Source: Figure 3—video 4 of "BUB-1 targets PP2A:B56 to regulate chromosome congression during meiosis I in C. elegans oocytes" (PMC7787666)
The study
The authors dissect fertilised oocytes from C. elegans worms, film meiosis I live on a spinning-disk confocal microscope, and test what PP2A does there and which proteins bring it to the chromosomes and spindle. BUB-1 is one candidate recruiter.

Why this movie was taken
It is a comparison using a different major phosphatase, PP1. Top row: wild type. Bottom row: bub-1(RNAi), in which BUB-1 is depleted. Left: GFP::GSP-2, the tagged PP1 catalytic subunit (grey; green in the merge). Middle: mCherry::histone, marking chromosomes (grey; magenta in the merge). Right: merge. Supplementary videos are maximum-intensity projections, and this one is labelled as despeckled. The printed clock runs from -120 to 420 s; time 0 is metaphase I, defined as the frame just before chromosome separation is first detected. Scale bar 10 µm.

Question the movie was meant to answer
Where is PP1 GSP-2 found over the course of meiosis I, how does its signal change with time, and is this the same or different when BUB-1 is depleted?

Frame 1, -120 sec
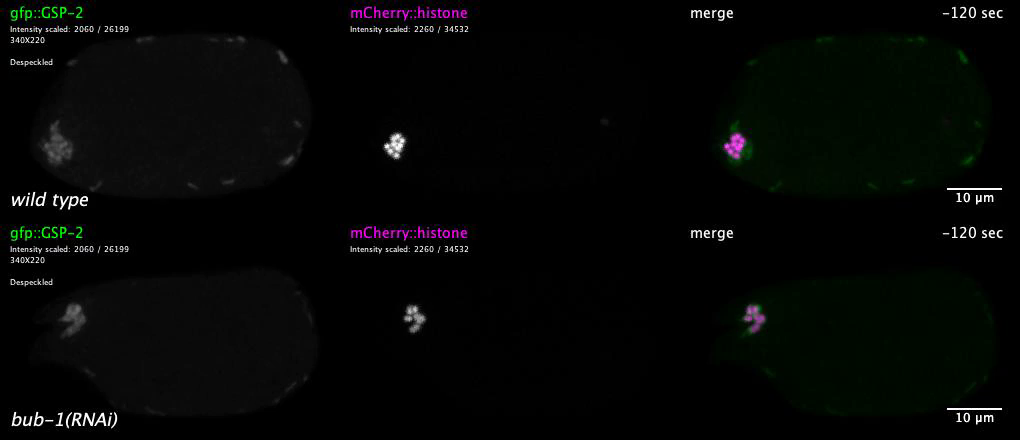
The system is a fertilised worm oocyte in meiosis I, which must separate paired homologous chromosomes and discard one set into a polar body. Six bivalents sit on a spindle without centrosomes, close to the cortex. Elsewhere, Aurora B at the mid-bivalent has been shown to license separase to cut cohesin between homologues, while PP1 opposes it on the long arms, preserving sister cohesion for meiosis II. BUB-1 is a kinetochore kinase and candidate PP2A recruiter; the movie asks whether PP1 GSP-2 also needs it.

Both oocytes are still before anaphase, with their chromosomes grouped at one end of the cell. In wild type the bivalents form a compact cluster; GSP-2 lies over it and spreads somewhat beyond the histone, so part of this pool is probably on kinetochores or spindle. GSP-2 also marks short cortical rods, resembling the linear elements that carry kinetochore proteins in these oocytes. A faint histone spot at the opposite end is probably sperm DNA.

After BUB-1 depletion the bivalents are more loosely arranged, yet GSP-2 still covers them, so its chromosomal loading does not obviously require BUB-1 at this stage. The cortical rods look fainter, though one oocyte per condition cannot establish a difference.

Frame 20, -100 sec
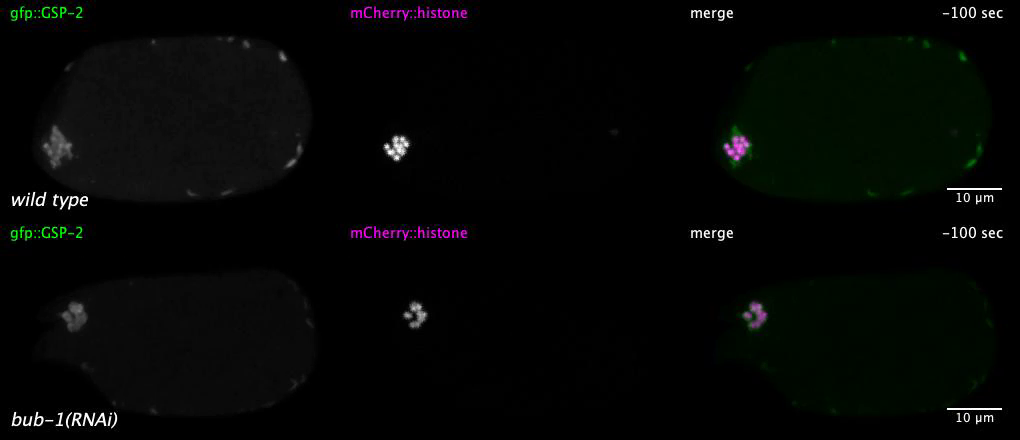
Both oocytes are still in prometaphase, moving bivalents within the spindle without separating homologues. In wild type the six or so histone masses shift slightly but stay tightly packed. The GSP-2 around them goes from a cluster with a side projection to a more compact, diamond-like outline that still tapers past the histone at two ends. An outline that extends past the DNA suits a pool on the spindle or kinetochores in addition to chromatin, though a projection cannot separate these.

In the BUB-1-depleted oocyte, the straggling chromosomes draw into an open ring, so they can still be moved, probably by microtubules and motors. Part of this change could be the spindle turning relative to the view. GSP-2 follows the chromosomes into the ring, which supports chromosomal loading without BUB-1, but shows little extension beyond them.

Cortical rods persist in both oocytes, again fainter after depletion; in wild type the one nearest the spindle is no longer visible, having dispersed or moved out of the imaged volume.

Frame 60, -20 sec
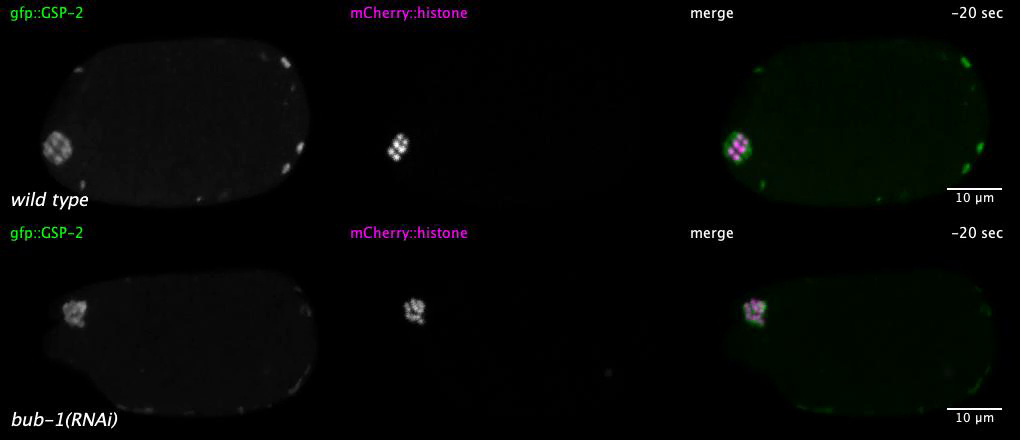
Both oocytes are bringing their bivalents into a tighter arrangement just before anaphase. In wild type the bivalents first line up side by side as parallel rods (by -40 s), then form a compact array of paired lobes. GSP-2 loses its tapered ends over the same period and becomes a rounded shell around and between the histone masses. Probably the spindle is shortening and rotating, as it does in these oocytes before anaphase. The shell also suits the cup-shaped kinetochores known to enclose each half-bivalent.

After BUB-1 depletion the open ring closes by -60 s, then collapses into an irregular cluster with one chromosome protruding, so congression continues but alignment is poorer. GSP-2 remains on these chromosomes, but only about 6% of it lies clearly beyond the histone, against about 30% in wild type. PP1 therefore still loads onto chromatin without BUB-1, while its peripheral pool, probably on kinetochores or spindle, looks reduced in this oocyte.

Several wild-type cortical rods become shorter, stubbier and brighter, and one near the spindle is visible again, so it had probably left the imaged volume. Those in the depleted oocyte stay faint. No homologues have separated.

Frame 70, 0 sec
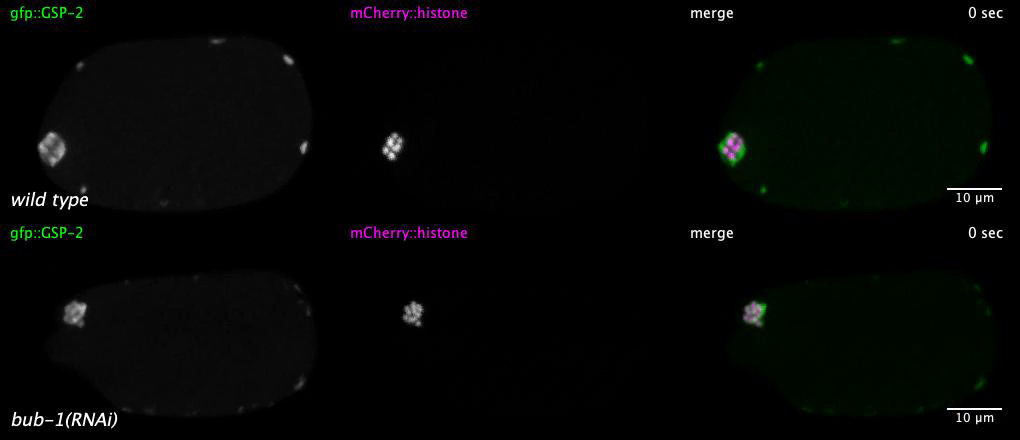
Both oocytes have reached metaphase I, the last frame before homologues are seen to part, so the APC/C has probably already begun freeing separase. GSP-2 over the chromosomes has started to brighten in both oocytes, by about a fifth relative to histone since -20 s, so PP1 enrichment begins before visible separation and does not wait for BUB-1. In wild type the bivalents hold their array of paired lobes. GSP-2 becomes more polarised: the even shell thickens into two caps, one facing the cortex and one facing the cytoplasm, flanking the histone. That is where outward-facing kinetochores and spindle poles should lie if the spindle is now perpendicular to the cortex, and suits kinetochore-bound PP1, although some signal between the masses remains.

After BUB-1 depletion the chromosomes stay in an irregular cluster with one still protruding. GSP-2 coats them, but its small chromatin-free rim is concentrated on the inner side. The lopsided rim could reflect poor alignment, a tilted spindle or partial loss of kinetochore PP1.

Wild-type cortical rods are fewer at the far end, and one appears along the side, perhaps by drifting into the imaged volume. One rod in the depleted oocyte brightens.

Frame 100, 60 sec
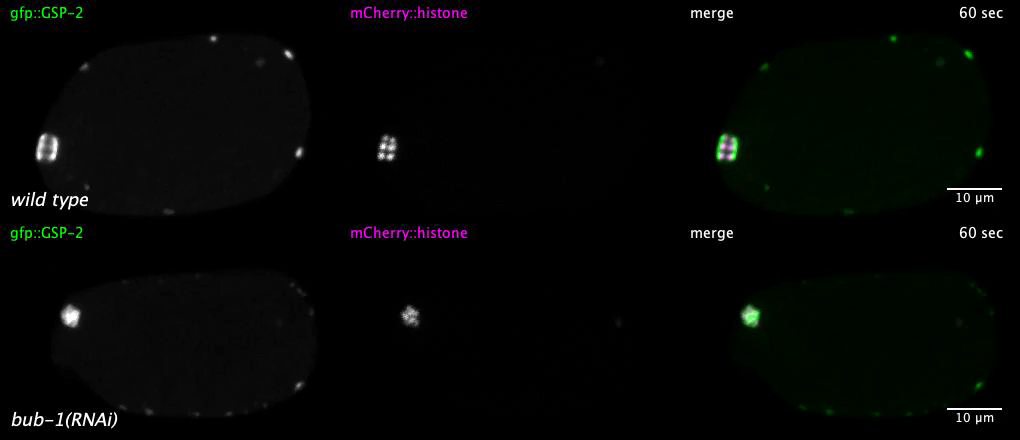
Wild-type homologues are beginning to part. By 20 s the bivalents have turned side-on as two facing rows, and by 60 s a histone-poor gap lies between them, although the row centres are still only about 1.5 µm apart. GSP-2 brightens and sharpens into two plates about 0.6 µm outside the rows, with weaker bands between them. This strengthens the case for kinetochore PP1. The plates do not move apart; they draw slightly closer (about 2.9 to 2.7 µm), so this is very early anaphase.

After BUB-1 depletion the protruding chromosome is drawn in by 20 s and the cluster compacts. GSP-2 nearly doubles relative to histone, at least as large a rise as in wild type, so compaction alone is unlikely to explain it. PP1 enrichment at anaphase onset therefore continues without BUB-1. Falling Cdk1 activity probably helps, since in human cells Cdk1 phosphorylation of a chromatin PP1 anchor reduces PP1 binding until anaphase [PMC4703885]. GSP-2 covers the cluster without forming two plates, and no clear gap opens. Poor alignment or an end-on spindle could hide separation.

In both oocytes a faint, distant histone spot, probably sperm DNA, now also carries weak GSP-2. Some cortical GSP-2 structures also brighten, mostly as compact spots in wild type, so PP1 is still rising there and on chromosomes together.

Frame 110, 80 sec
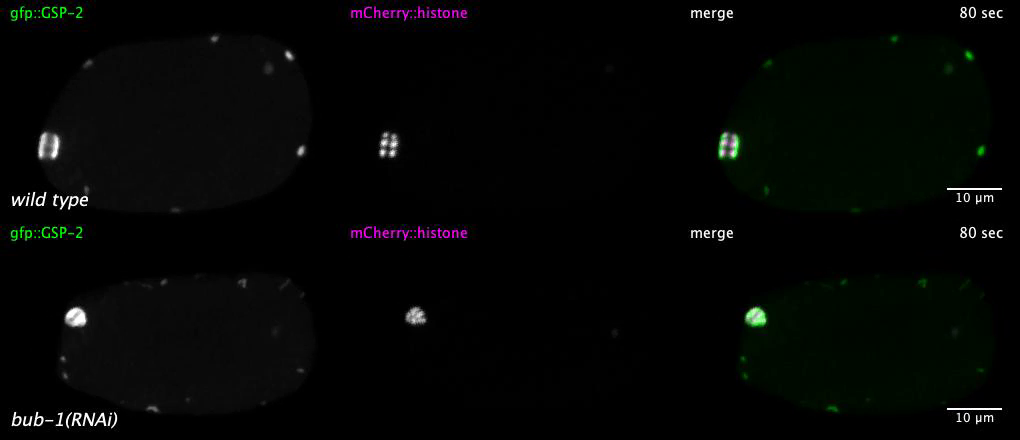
Wild-type homologues continue to separate, slowly: the histone row centres go from about 1.5 to 1.7 µm apart, and the gap between them clears further. The two bright GSP-2 plates do not move out with them but stay about 2.7 µm apart, so the chromosomes are advancing into PP1-rich plates that still lie on their outer faces. This fits kinetochores, or shrunken spindle poles, being approached by chromatin in the first phase of anaphase. Weaker inner GSP-2 persists beside the gap.

After BUB-1 depletion the cluster broadens into a dome, and a narrow GSP-2-poor slit now crosses it obliquely, with histone still visible along it. This may be the first sign of two homologue sets parting on a tilted axis, which would favour the poor-view explanation over failed separation. A single frame cannot exclude a chance gap between chromosomes. GSP-2 on both sides stays intense, so PP1 enrichment holds without BUB-1.

The depleted oocyte's spindle-end cortex also changes from indented to blunt, and more cortical GSP-2 spots and hooks appear. Cortical contraction or shifting of the cell in the imaged volume could explain this, so it need not mean new recruitment.

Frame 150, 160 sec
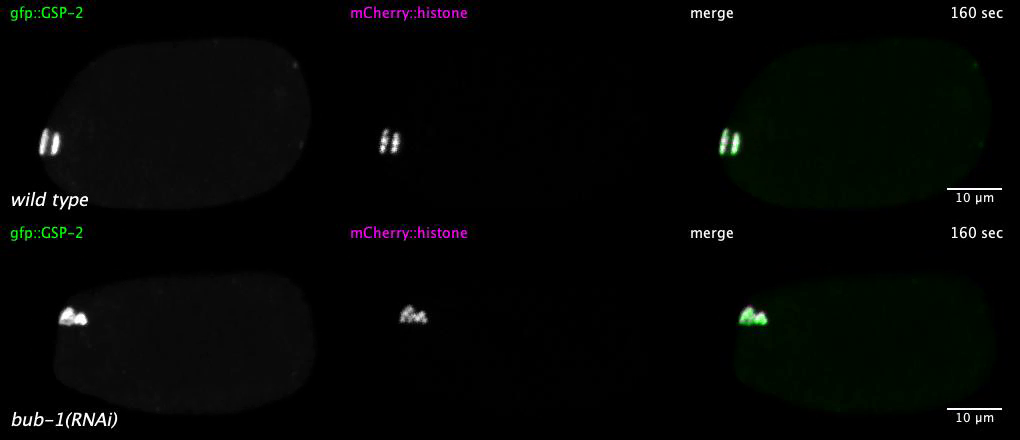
Both oocytes are advancing through anaphase, and PP1's cortical and chromosomal pools now behave differently. The cortical GSP-2 structures fade over about a minute, mostly by 120 s after BUB-1 depletion and by 140–160 s in wild type. They were fainter in the depleted oocyte, so its earlier loss may not reflect faster disassembly. Chromosomal GSP-2 stays bright, so this is probably dismantling of kinetochore-like assemblies rather than general PP1 loss; other work also sees these cortical elements disassemble in anaphase I [PMC13245919].

In wild type the histone rows separate from about 1.7 to 2.2 µm, while the GSP-2 peaks draw in from about 2.7 to 2.2 µm until the two coincide. GSP-2 thus changes from rims outside the histone to bars over it, first on the inner set, and the signal between the rows weakens. PP1 is probably shifting from kinetochore cups onto chromatin, as kinetochores disassemble in anaphase in these oocytes [PMC5684144].

After BUB-1 depletion the slit opens into a notch, splitting the cluster into a large cortical lobe and a smaller inner one, still touching. Separation is therefore under way, though uneven, with GSP-2 on both lobes.

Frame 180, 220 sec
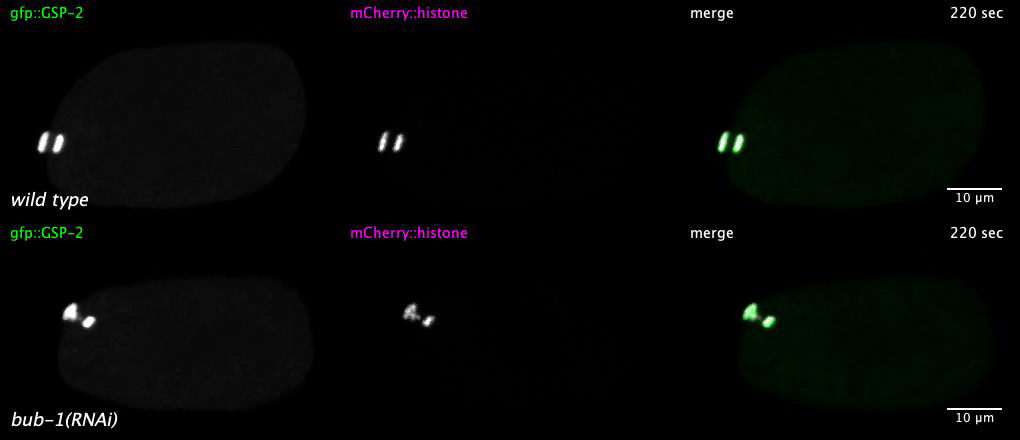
Both oocytes are now in mid-anaphase, pulling the two homologue sets steadily apart while PP1 stays on chromatin. In wild type the sets move from about 2.1 to 2.8 µm apart, and lobed chromosome rows consolidate into shorter, smooth bars. Both GSP-2 edges now shift outward with the histone and coincide with it, supporting the move from kinetochore cups onto chromatin. Only a weak glow remains between the sets, no stronger than the halo beside them, so no distinct midzone pool of PP1 is seen. In other work on these oocytes, microtubules growing between the sets push them apart [PMC5684144]. The last cortical GSP-2 spots disappear by 200 s.

After BUB-1 depletion the two lobes separate along an oblique axis, confirming homologue separation. The inner set rounds into a compact mass, while the cortical set stays larger and splayed. Dimmer histone bridges the sets at 180 s and by 220 s is a projection trailing from the cortical set, probably lagging or stretched chromatin. It carries GSP-2, but only about half as much per histone as the main masses. Both main masses keep strong GSP-2, so BUB-1 loss disturbs segregation more clearly than PP1 retention. The size difference could reflect missegregation or looser packing.

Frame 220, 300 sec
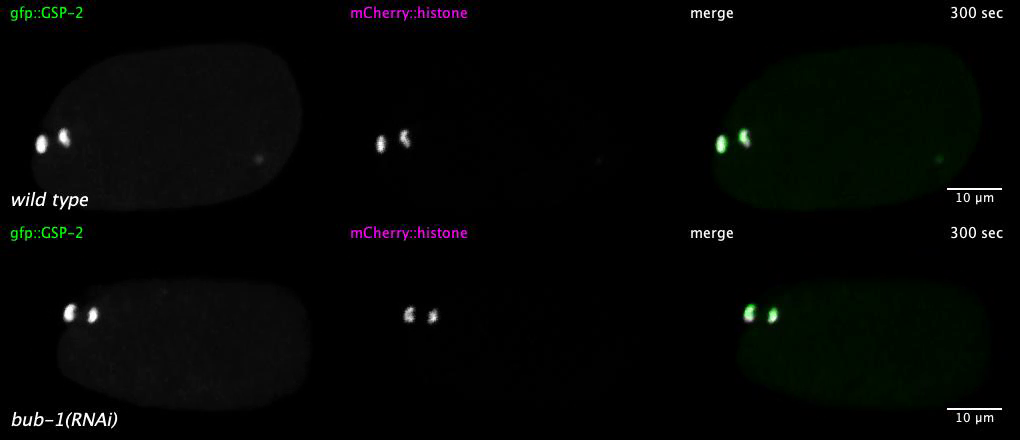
Both oocytes are in late anaphase I, and PP1 stays on both chromosome sets as they part. In wild type the centre-to-centre distance grows from roughly 2.8 to 4.5 µm, mainly because the inner set moves inward while the outer set stays at the cortex; midzone microtubules probably do the pushing. Each set shortens and the inner one bends. The cortex now bulges around the outer set, perhaps preparing for polar body extrusion.

After BUB-1 depletion the distance grows less in projection, from about 3.6 to 4.4 µm, and the inner set swings around until the pair lines up with the cell's long axis. The trailing histone projection draws back into the cortical set by 260 s, so the lagging chromatin was probably resolved there. The cortical set compacts, making the two masses more similar, which favours looser packing over gross missegregation.

GSP-2 remains strong on all four masses; its small, changing offsets from histone probably reflect motion between exposures. In wild type the distant, presumed sperm DNA drifts back into the imaged volume still carrying GSP-2, so the egg cytoplasm as a whole appears to allow PP1 onto chromatin at this stage.

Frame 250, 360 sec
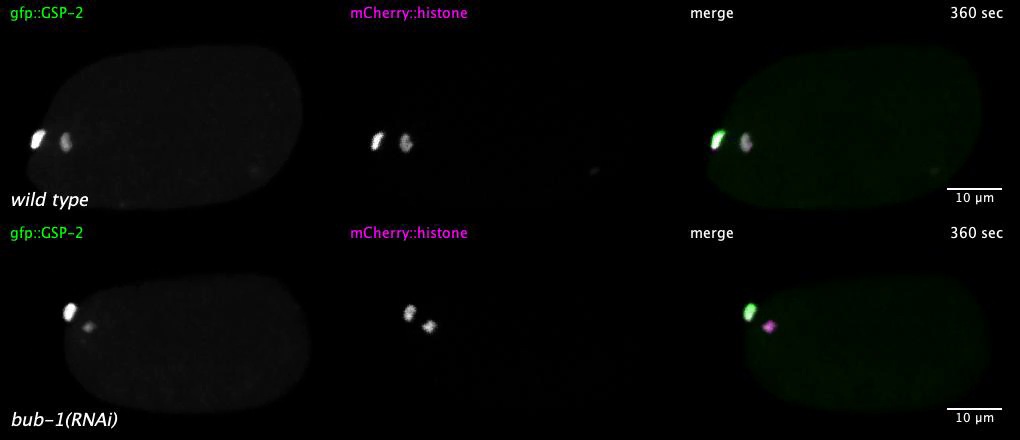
PP1 is now leaving the chromosomes that stay in the egg but not those beside the cortex, which are probably bound for the polar body. In wild type, GSP-2 on the inner set dims steadily from about 320 s to roughly half its 300 s level. After BUB-1 depletion the loss is mostly between 340 and 360 s, leaving about 30% on the inner set. Histone stays bright there, so dispersal or focus cannot explain the loss. In wild type inner histone also dims, but GSP-2 falls more, losing about 30% relative to histone, so PP1 is released there too. Wild-type sperm DNA also loses most of its GSP-2 from 320 to 360 s while its histone remains, pointing to a change throughout the egg cytoplasm.

Probably rising Cdk1 activity before meiosis II weakens PP1 docking, while the forming polar body shields its set. Release occurs in both oocytes, so it does not obviously require BUB-1.

Wild-type sets separate further, to roughly 5.3 µm; depleted sets mainly reorient again. A faint wild-type cortical spot appears from 340 s, possibly renewed assembly.

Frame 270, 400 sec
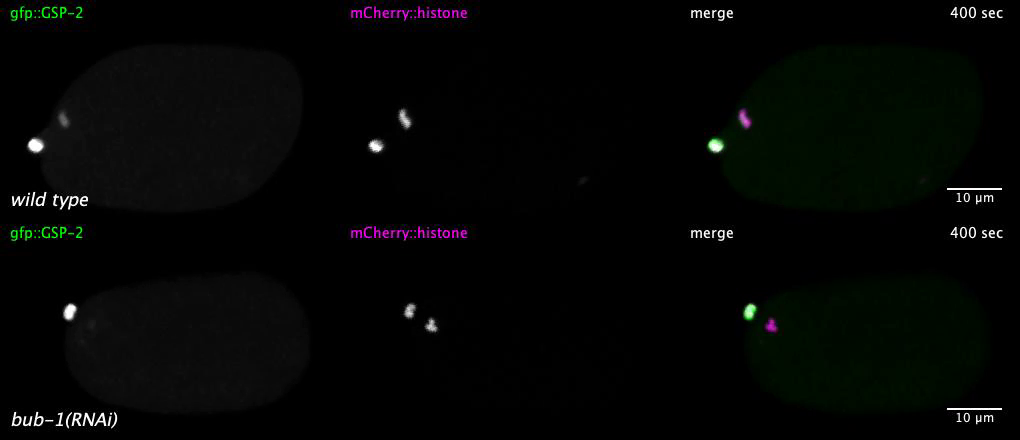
PP1 keeps leaving the chromosomes retained in the egg, while the sets bound for the polar body hold theirs. Wild-type inner GSP-2 drops to about 30% of its 300 s level but still forms a distinct bar, while the histone there tightens into a narrow bar and regains brightness, so looser or deeper chromatin cannot explain the continued loss. After BUB-1 depletion, inner GSP-2 becomes almost undetectable over a still-bright, three-lobed histone mass, so release does not obviously require BUB-1 and is further along here than in wild type. Rising Cdk1 activity remains a plausible cause, but is not measured here.

In wild type the egg cortex draws back, leaving the outer set at or beyond its edge as a rounded mass, consistent with polar body formation; this could isolate its PP1 from the egg's changing cytoplasm. The inner set swings sideways to the cortex, where a meiosis II spindle would form, taking the separation to about 7 µm. The depleted sets barely move.

The faint wild-type cortical spot is gone, weakening the idea of renewed assembly.

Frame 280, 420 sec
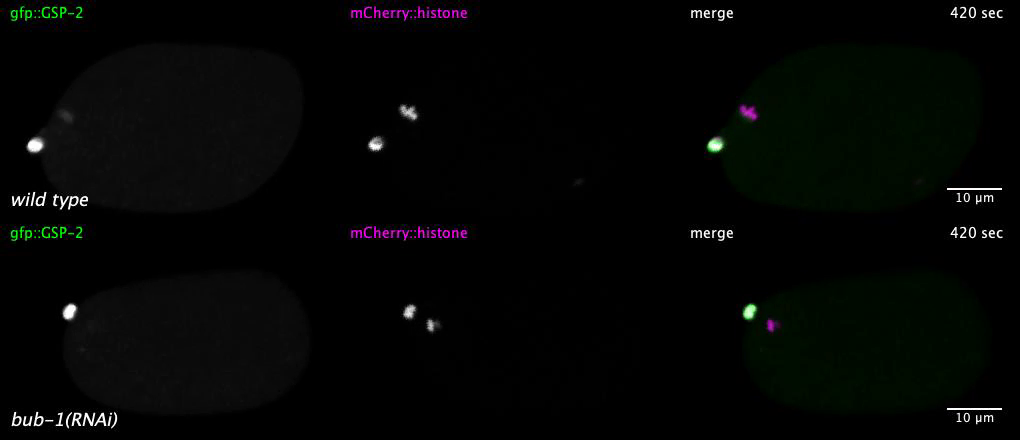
PP1 release from the chromosomes kept in the egg is nearly complete in both oocytes. Wild-type inner GSP-2 drops from a distinct bar to a dim smudge, under a tenth of its 300 s level, over still-bright histone. After BUB-1 depletion, the inner set has almost no GSP-2 above cytoplasm, while both cortical sets stay bright. This contrast still suits a cytoplasmic change that the forming polar body escapes, probably rising Cdk1 activity.

The wild-type inner chromosomes go from a narrow bar to a lobed cluster about 8.5 µm from the outer set, and the depleted set from three lobes to a short bar with a dim patch beside it. Individual chromosomes are probably loosening and turning as a meiosis II spindle forms, though rotation alone could do this.

Overall, PP1 follows the same course in both oocytes: loading before anaphase, enrichment through anaphase, then selective loss. Its recruitment to chromatin therefore does not obviously require BUB-1, although the peripheral pool outside the histone was smaller before anaphase, depletion may be incomplete and each condition is one oocyte.

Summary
A worm oocyte in meiosis I parts its homologues on a spindle without centrosomes and discards one set in a polar body. Before anaphase (-120 to 0 s) PP1 GSP-2 coats the chromosomes and, in wild type, extends well past the histone, finally forming two caps that suit kinetochores. It also marks cortical rods. GSP-2 begins to brighten by 0 s and rises on chromosomes and some cortical structures together until about 40–60 s. Homologues part visibly by about 60 s in wild type, later and less evenly after BUB-1 depletion. Wild-type rows move outward into GSP-2 plates that stay in place or draw inward, so by 160 s rims outside the histone have become bars over it, probably a shift from kinetochores to chromatin. Cortical GSP-2 fades by 120–200 s. Both sets stay bright through 300 s, when wild-type separation is about 4.5 µm, reaching about 7 µm by 400 s and 8.5 µm by 420 s. From about 320 s in wild type, and mainly 340–360 s after depletion, the inner sets lose GSP-2 while cortical sets keep it. Falling, then rising, Cdk1 activity could drive this cycle, but was not measured.

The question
The movie answers this clearly for timing and place, but only partly for BUB-1 dependence. GSP-2 is on chromosomes and their periphery and on cortical rods before anaphase (-120 to 0 s), strongly enriched on separating chromosomes (60–300 s), and finally lost from the set kept in the egg (from 320–340 s, nearly complete by 420 s). The BUB-1-depleted oocyte follows the same course, with at least as large a rise relative to histone, so chromosomal PP1 does not obviously need BUB-1. Three differences remain: its cortical rods are fainter (-120 s), only about 2–7% of its GSP-2 lies clearly beyond the histone before anaphase against 22–33% in wild type, and it lacks wild type's paired caps and plates (0–80 s). Poor alignment or spindle tilt could explain the last, and perhaps part of the second. One oocyte per condition, possible residual BUB-1 and a display that saturates on anaphase chromosomes leave smaller effects open.

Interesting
1. PP1 leaves the retained chromosomes but not those at the cortex (320–420 s). Presumed sperm DNA follows the egg: it has little GSP-2 before anaphase, gains it by 60 s in both oocytes, and in wild type still carries it at 320 s and loses most by 360 s while its histone stays. This suggests control by egg cytoplasm, probably Cdk1, that the polar body escapes. The pattern is clear; the cause is a guess. Block polar body extrusion, or inhibit Cdk1 after anaphase I, and ask whether both sets then behave alike.

2. Cortical GSP-2 rises with the chromosomal pool, then disappears while chromosomal GSP-2 stays bright, so PP1 probably has separate anchors. The faint rods and small peripheral pool after depletion hint that BUB-1 helps at kinetochore-like sites; confidence is low. Quantify both pools in many oocytes, with a kinetochore marker and depletion of KNL-1, a known PP1-docking protein.

3. Dimmer histone bridges the parting sets after BUB-1 depletion (180–200 s), then trails from the cortical set and draws back into it by 260 s. It has about half the GSP-2 per histone of the main masses. It could be lagging chromatin that loads PP1 poorly, or the ratio could be distorted by blur and projection. I am unsure. Measure the GSP-2-to-histone ratio on laggards in three dimensions, alongside tubulin imaging.

